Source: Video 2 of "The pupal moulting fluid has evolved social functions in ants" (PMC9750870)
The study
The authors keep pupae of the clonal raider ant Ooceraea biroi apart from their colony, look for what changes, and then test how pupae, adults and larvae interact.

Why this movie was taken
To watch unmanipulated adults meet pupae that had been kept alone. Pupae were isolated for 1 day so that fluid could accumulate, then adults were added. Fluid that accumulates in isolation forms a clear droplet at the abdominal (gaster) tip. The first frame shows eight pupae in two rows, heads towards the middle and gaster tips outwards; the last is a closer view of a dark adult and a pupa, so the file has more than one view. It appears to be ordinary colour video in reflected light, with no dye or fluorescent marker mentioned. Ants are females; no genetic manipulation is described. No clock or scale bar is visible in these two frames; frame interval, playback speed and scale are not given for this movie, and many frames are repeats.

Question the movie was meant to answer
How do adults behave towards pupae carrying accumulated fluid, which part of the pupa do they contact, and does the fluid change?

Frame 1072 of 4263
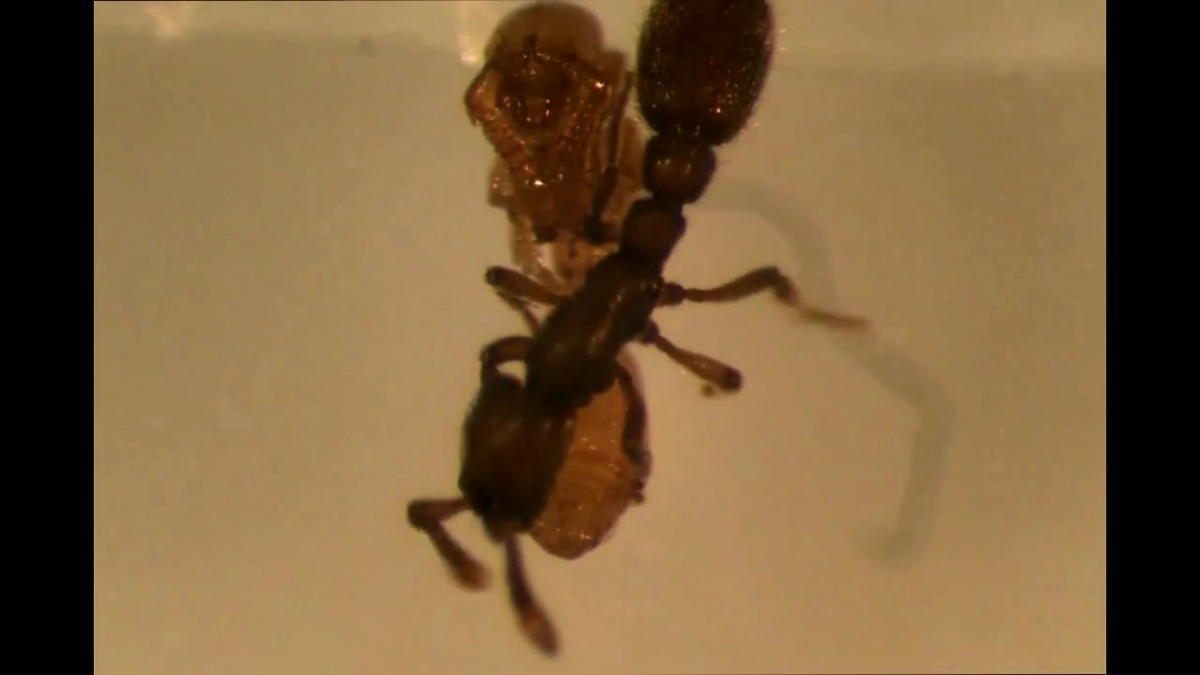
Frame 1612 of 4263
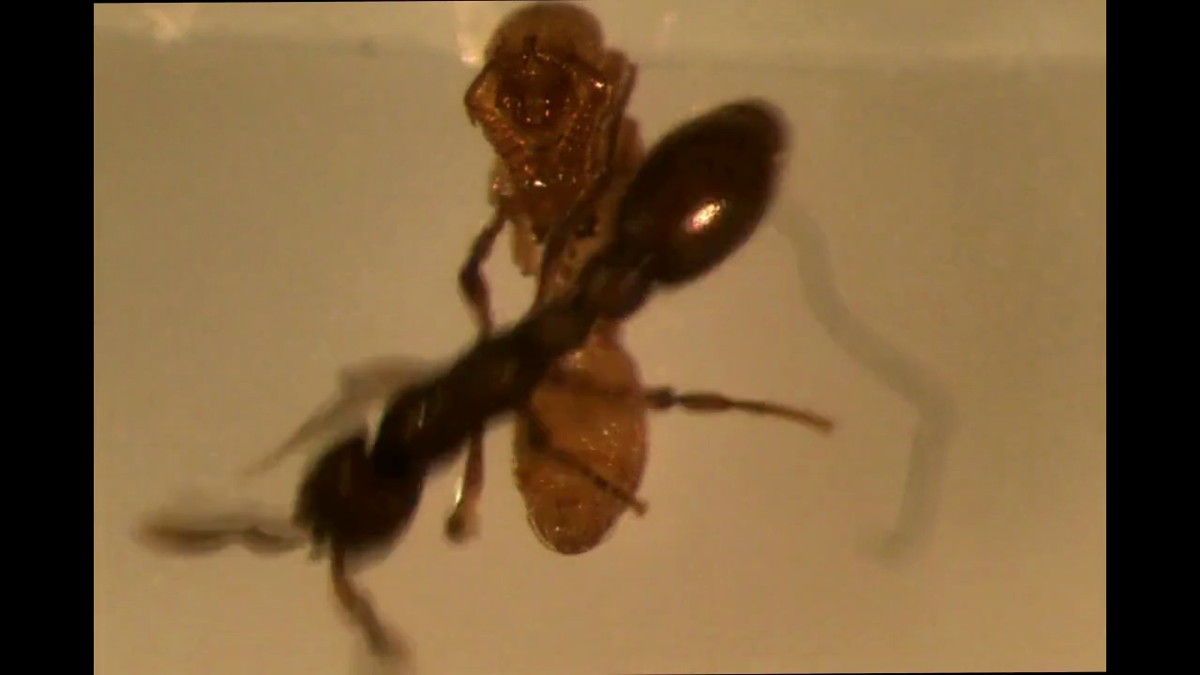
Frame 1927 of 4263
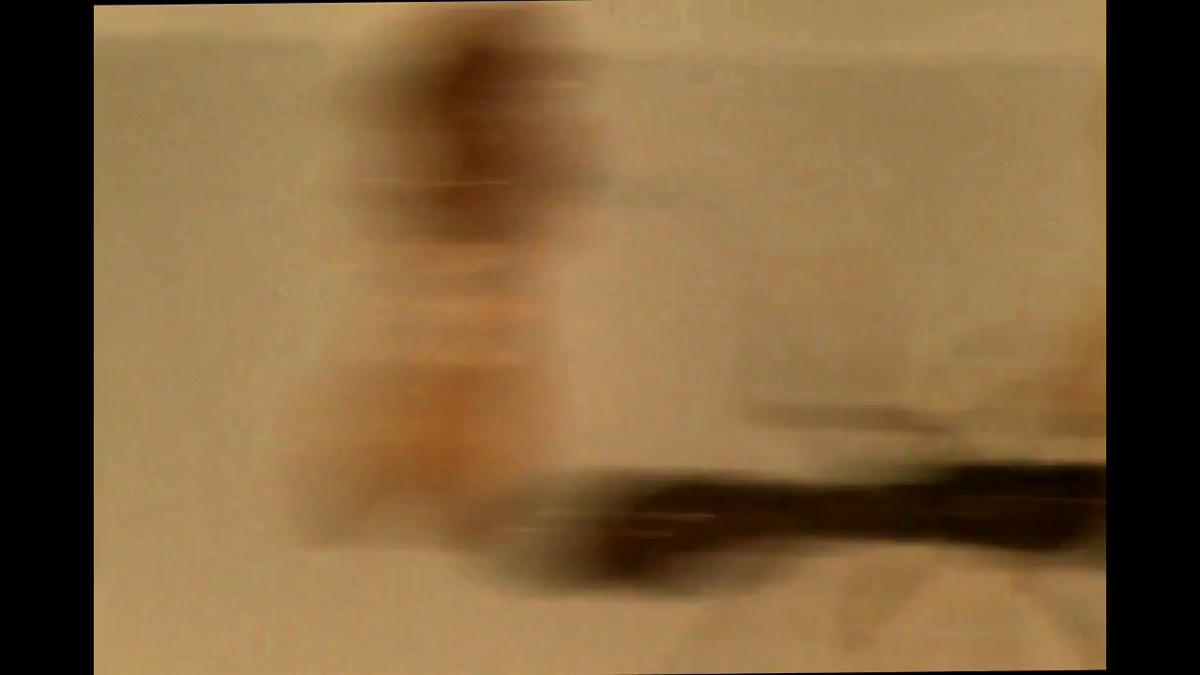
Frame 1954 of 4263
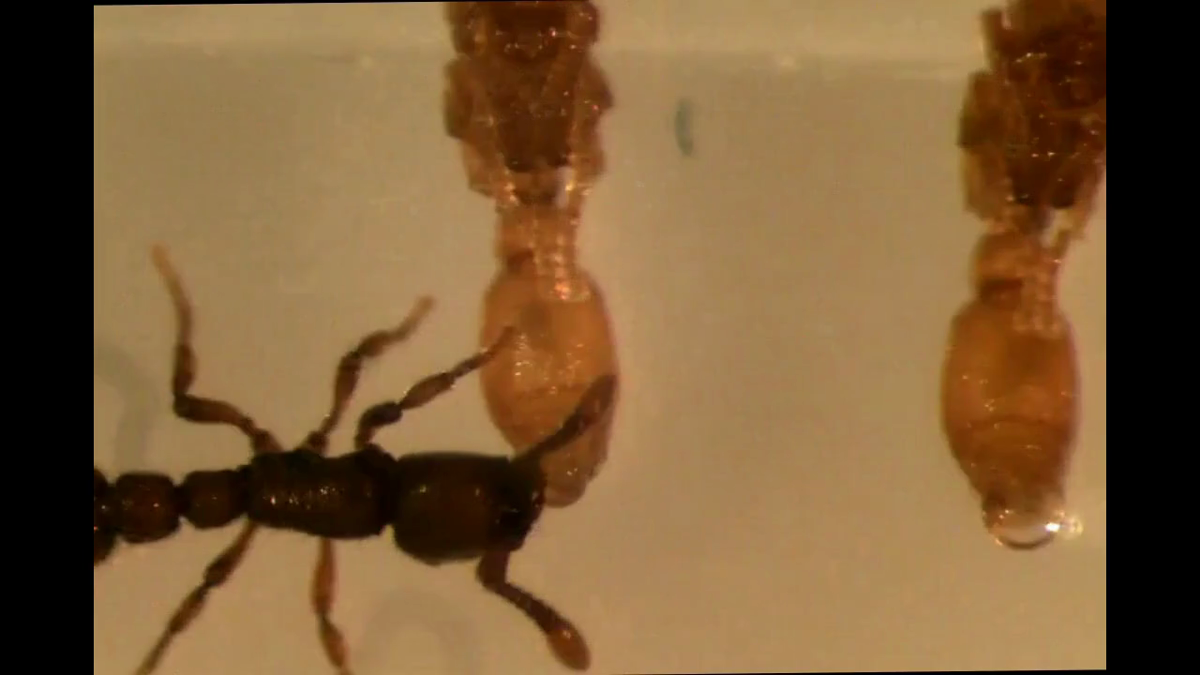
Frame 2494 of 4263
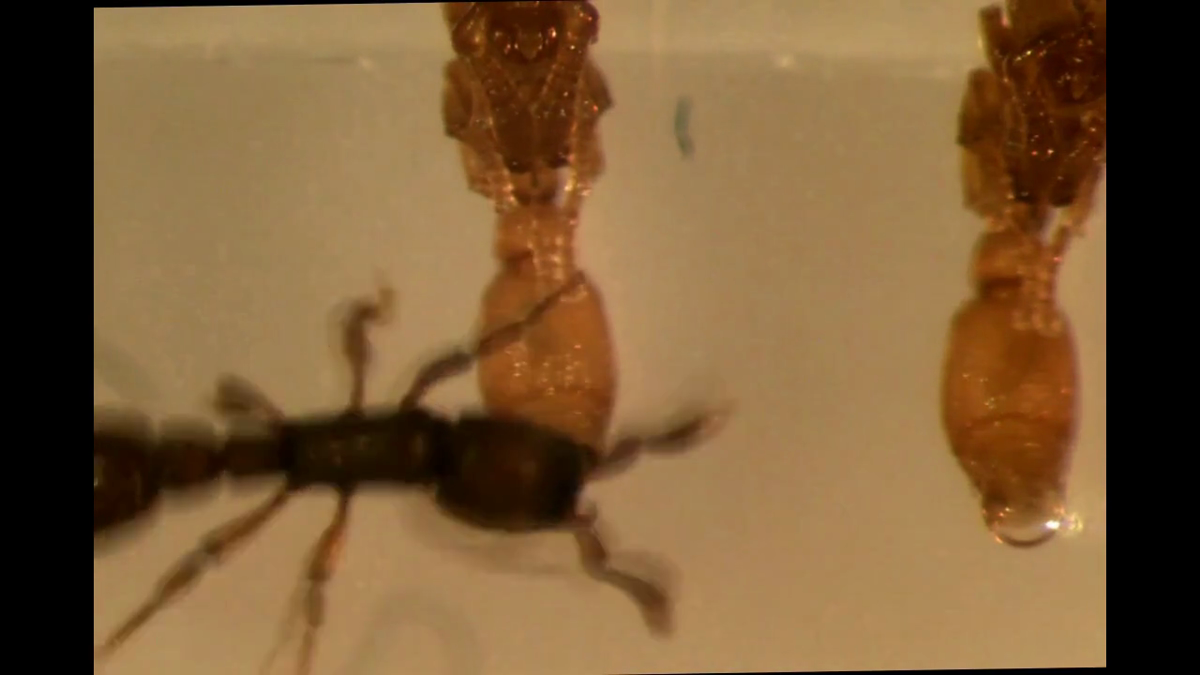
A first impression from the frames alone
Mouth contact long outlasts the visible droplet in successive visits. Seen: on the first pupa the bulge is gone early in the hold, yet the posture is almost the same at 974, 1095, 1217, 1338 and 1460. On the second pupa the exposed tip already looks bare at 2190 and 2311 while the mouth end stays in place. The third encounter repeats this later (3771-4204). Inference: most of the contact may be spent on something other than removing the visible drop, such as drawing out continuing seepage, taking fluid from under the pupal cuticle, licking solutes or grooming. If fluid is taken as fast as it emerges, droplet volume would underestimate intake.

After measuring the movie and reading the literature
Ants keep mouthing pupae after drops vanish
In three of four still mouth holds filmed on three ant pupae, an adult kept its mouth at the pupal tip for a few hundred frames with no visible drop; whether it was still drinking then is untested, and in the fourth hold the drop was lost slowly through much of the contact.

What would settle the interpretation cannot be done here: dye intake before and after bulge loss, and hold time on rinsed or sealed tips. What follows concerns timing in four still holds on three pupae in one movie.

Clonal raider ant pupae kept alone carry a clear drop at the abdominal tip. The first reader said the drop goes early while the adult's mouth stays. That is seen in 3 of 4 holds, and the reader's lead example is not one of them. On pupa 1 the tip edge retreats 17.8 px gradually: 44% by frame 849, 61% by 1001, 84% by 1161, 97% by 1361, in a hold ending near 1460. The gaster returns to within half a pixel afterwards, so the total is lost fluid outline. The timing inside the hold is less sure, because the gaster may have sunk 1-2.7 px, which would put completion nearer 1190.

On pupa 2 the exposed bulge is 95% gone by 2153 and the edge is flat to 2353 with the mouth still there, about half of the filmed hold. On pupa 3 the edge stops near 3161 and the first hold runs to about 3450. The tip is then seen bare, and a second hold of about 330 frames follows. During that hold the gaster itself is moved, so its outline says nothing about fluid. The untouched neighbour's drop moved only with its own body.

One correction: my first landmark test, by phase correlation, was unsound and is replaced by template matching with an imposed-shift control.

The plainest cause is slow drinking, then taking the last film and new seepage at the exit. The anatomy allows this: fluid under the pupal case leaves through the rectal invagination. It is inferred, not seen. Pupa 1's gaster does not narrow except where the drop was, which speaks against large drainage from inside but not small seepage. Fluid hidden under the mouth, or grooming, remain live rivals; occluded pupae still receive some attendance, though less.

The source paper already states prolonged mouth contact and consumption as fluid is secreted, with dye evidence. The nearest other paper opened, a review of ant feeding, describes licking of small drops. What is left is a rough time course in single holds: a modest detail, and a correction to 'gone early' for pupa 1.

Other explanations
1. Fluid still present on the hidden side under the mouth, so contact and removal end nearly together (about 20%). For: that side is never seen; pupa 1's outline retreats through much of its hold. Against: pupa 3 was seen bare before its second hold.
2. Grooming, tasting or licking solutes without fluid intake (about 20%). For: occluded pupae still get attended about a third of the time (read by eye, Fig. 1g). Against: attendance is lower when secretion is blocked, though that score is any contact, not mouth contact at the tip.
3. Active drainage from under the pupal case (about 5%). For: open, connected exuvial space; gaster displaced and held in pupa 3's second hold. Against: no narrowing of the gaster in the one pupa measurable (1 of 3).
Artefacts: cuts inside holds excluded; camera drift excluded by the neighbour's drop and waist; local pupal movement excluded for the total retreat in pupa 1 and vertically for pupa 3 first hold, not fully for timing in pupa 1 or the tip of pupa 2.

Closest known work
PMC9750870 (opened) is nearest: same animals, prolonged mouth contact, intake as secreted, dye uptake. Left as new: only a rough time course of drop loss within single holds.
PMC10577024 (opened): ants lick or passively suck liquids; formicines switch to licking when drops are too small. Same: handling of small drops. Differs: food liquids, no O. biroi in a word search.
PMC13094243 (opened): pupae help brood in Monomorium pharaonis; cites the source, no secretion observed directly.
PMC3854126 (not opened): sanitary care of pupae, abstract only.

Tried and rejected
The phase-correlation landmark test in checks is withdrawn: it locks near zero, reporting 0.3 px in pupa 3's second hold where template matching and the eye find about 7 px. Template matching recovered an imposed 7, 4 px shift as 7.5, 3.8 (different frames, so true motion is included); its matches on pupa 1's upper gaster in the hold, pupa 1's lower gaster after 1241 and pupa 2's tip side were blocked by the adult and unusable.
Drop vanishing at the start of pupa 1's hold: rejected. Gaster narrowing: not found. Head motion in drop versus bare phases: no clear change, but 8-frame sampling cannot see licking. A check ran out of memory. Searches 26, 27, 31, 32 and 36 gave little of direct use beyond the feeding review.

